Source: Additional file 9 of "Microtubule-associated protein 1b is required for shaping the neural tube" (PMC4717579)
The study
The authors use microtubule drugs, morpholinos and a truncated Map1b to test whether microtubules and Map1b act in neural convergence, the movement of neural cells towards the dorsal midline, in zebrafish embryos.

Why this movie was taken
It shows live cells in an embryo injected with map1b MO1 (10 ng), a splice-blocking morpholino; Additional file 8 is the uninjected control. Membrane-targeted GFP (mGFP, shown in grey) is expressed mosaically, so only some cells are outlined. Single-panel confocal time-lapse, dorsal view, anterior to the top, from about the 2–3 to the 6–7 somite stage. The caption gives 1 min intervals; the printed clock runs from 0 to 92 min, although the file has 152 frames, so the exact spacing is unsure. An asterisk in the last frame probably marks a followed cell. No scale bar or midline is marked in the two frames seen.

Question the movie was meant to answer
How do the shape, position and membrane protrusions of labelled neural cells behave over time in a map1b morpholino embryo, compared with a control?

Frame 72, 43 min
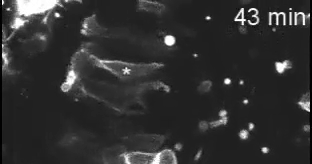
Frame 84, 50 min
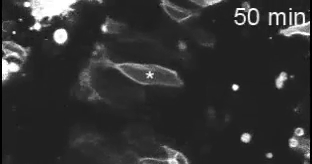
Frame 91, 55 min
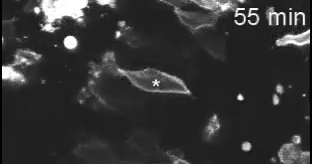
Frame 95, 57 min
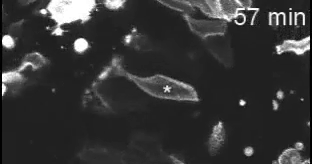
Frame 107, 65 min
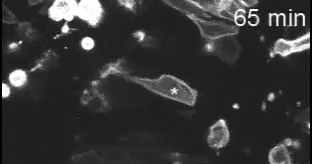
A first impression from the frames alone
Soma-like bulge moves to the medial end, leaves a thin tail, then partly spreads back. Seen: at 42-43 min the cell is a long wedge. By 65-72 min most of its width is a compact oval at the medial end on a thin tail, while the tip gains little. By 80-89 min the body tapers further back again. Inference: this could be nuclear/somal translocation inside an anchored elongated cell, resembling the saltatory movement of migrating neurons, rather than simple rear retraction. MAP1B is known to influence neuronal migration, so the nucleus-tip coupling is worth asking about. No nucleus is labelled here.

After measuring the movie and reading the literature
Cell bulge sits away from midline, control cell
In one neural cell whose thin end sits at the embryo's midline, the bulky part ends up closer to the end facing away from the midline, mostly because that far end shortens; the authors' own figure shows this cell as an untreated control, so the change says nothing about loss of Map1b.

Neural cells of the zebrafish neural plate move to the dorsal midline, stretch, and attach. The first reader saw the bulk of one followed cell gather at its 'medial' end on a thin 'lateral' tail, in a map1b morphant, and thought of a soma translocating as in a migrating neuron.

What was not tested comes first. One cell was measured, without a nuclear label or z data, and none of the 3 other movies gave a clean repeat.

In that cell (1 of 1) the change of shape is real. Body-centre-to-right-tip distance falls from 36.0 px at frames 84-91 to 23.5 px at 116-123, at all three thresholds. Rim brightness and edge sharpness show no trend then, but area falls about 20%, so tilt remains possible. The bulge does not travel toward a still tip. Body-to-elbow distance grows 8 px while the whole cell lengthens, then holds at 60-64 px; tip-to-elbow then drops from 94 to 86 px. Against a drifting bead the body is still, and the tip withdraws about 15 px. The later spreading back is slight, and its last part depends on threshold and comes as the cell dims.

Two premises fail. The authors draw the midline through the thin left end of this cell in Fig. 8a, so the 'tail' is the midline process and the 'medial tip' faces away from the midline. And Fig. 8a puts the cell in the Control row: hand-read landmarks fit in 3 of 3 panels tested, one of them against shuffles. Additional file 8, captioned WT, resembles the map1b MO1 row. The text says controls elongate and morphants lag, which agrees with the figure, so the two movie captions were probably exchanged; exchanged figure rows cannot be excluded from pixels. I found no published correction. For anyone reusing these movies this matters more than the bulge.

The best reading is ordinary: a spindle-shaped control cell, attached at the midline, whose medial process thins and whose lateral end shortens. The cause is untested. The nearest paper opened, PMC6372647, describes elongation and spindle shapes in this tissue; nuclear drift in spanning cells is known in zebrafish retina. What is left is a single body-to-tip trace. In wild-type Additional file 3 a bulge-to-tip distance also changes, but with the tip extending and orientation unknown, so it does not count as a repeat. No claim about Map1b and nucleus-tip coupling can rest on this movie; labelled nuclei with mGFP in 3D, in several cells per genotype, would be needed.

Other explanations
1. Tilt or focus change as main cause, about 20%. For: area loss of about 20% in the main shift, larger area changes before and after; no z data. Against: rim 95th percentile 125-144 and edge gradient 25-32 without trend over frames 94-126, constant maximum width. For the final spreading back it is the likelier cause.

2. Nuclear or somal translocation inside the anchored cell, about 12%. For: body-to-elbow grows 8 px. Against: the growth comes while the whole cell lengthens, then stops while body-to-tip goes on falling; the body is still against the bead; no nuclear label.

3. Entry into mitotic rounding, about 5%. For: oval body. Against: no sphere and no division by frame 152.

4. Neuron-like saltation toward a leading tip, changed by Map1b loss, below 3%. Against: that end faces away from the midline and withdraws; Fig. 8a calls the cell a control.

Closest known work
PMC6372647 (opened, passages) is nearest: live zebrafish neural plate cells elongate, become spindle-shaped and reorient at the midline, with nuclei tracked. Same tissue and about the same stage. Left over: body-to-tip distance over time in one mosaically labelled, midline-attached cell; that paper says single-cell shapes from mosaic labelling still awaited analysis.

PMC2791877 (opened, passages): stochastic nuclear movement in zebrafish retinal neuroepithelium. Similar drift within a spanning cell; differs in tissue, stage and labelled nuclei.

PMC12509490 (opened, passages): neural plate surface protrusions; ascribes earlier described ones to dynamic spindle cell shape. 

PMC7774892 (opened, passages): midline attachments in the neural rod, later stage.

PMC3623869 (opened, passages): midline polarisation in general.

PMC4309187, PMC7538155 (not opened, search result): interkinetic nuclear migration.

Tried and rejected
Whole-frame phase correlation: field drift reaches about +59 px in x, so raw positions are not migration. Frames before 84 left out of the main comparison because the right end is faint and threshold-dependent. Bead reference: the bead drifts on its own, so only supporting, and it was not followed past frame 131. Elbow is hand-read. Pixel match to Fig. 8a not possible. Additional file 3 as a repeat: rejected, as its bulge-to-tip change goes with tip extension and its later frames merge with beads. An exchange of captions proven from pixels alone: rejected, since it rests on the figure labels and text.

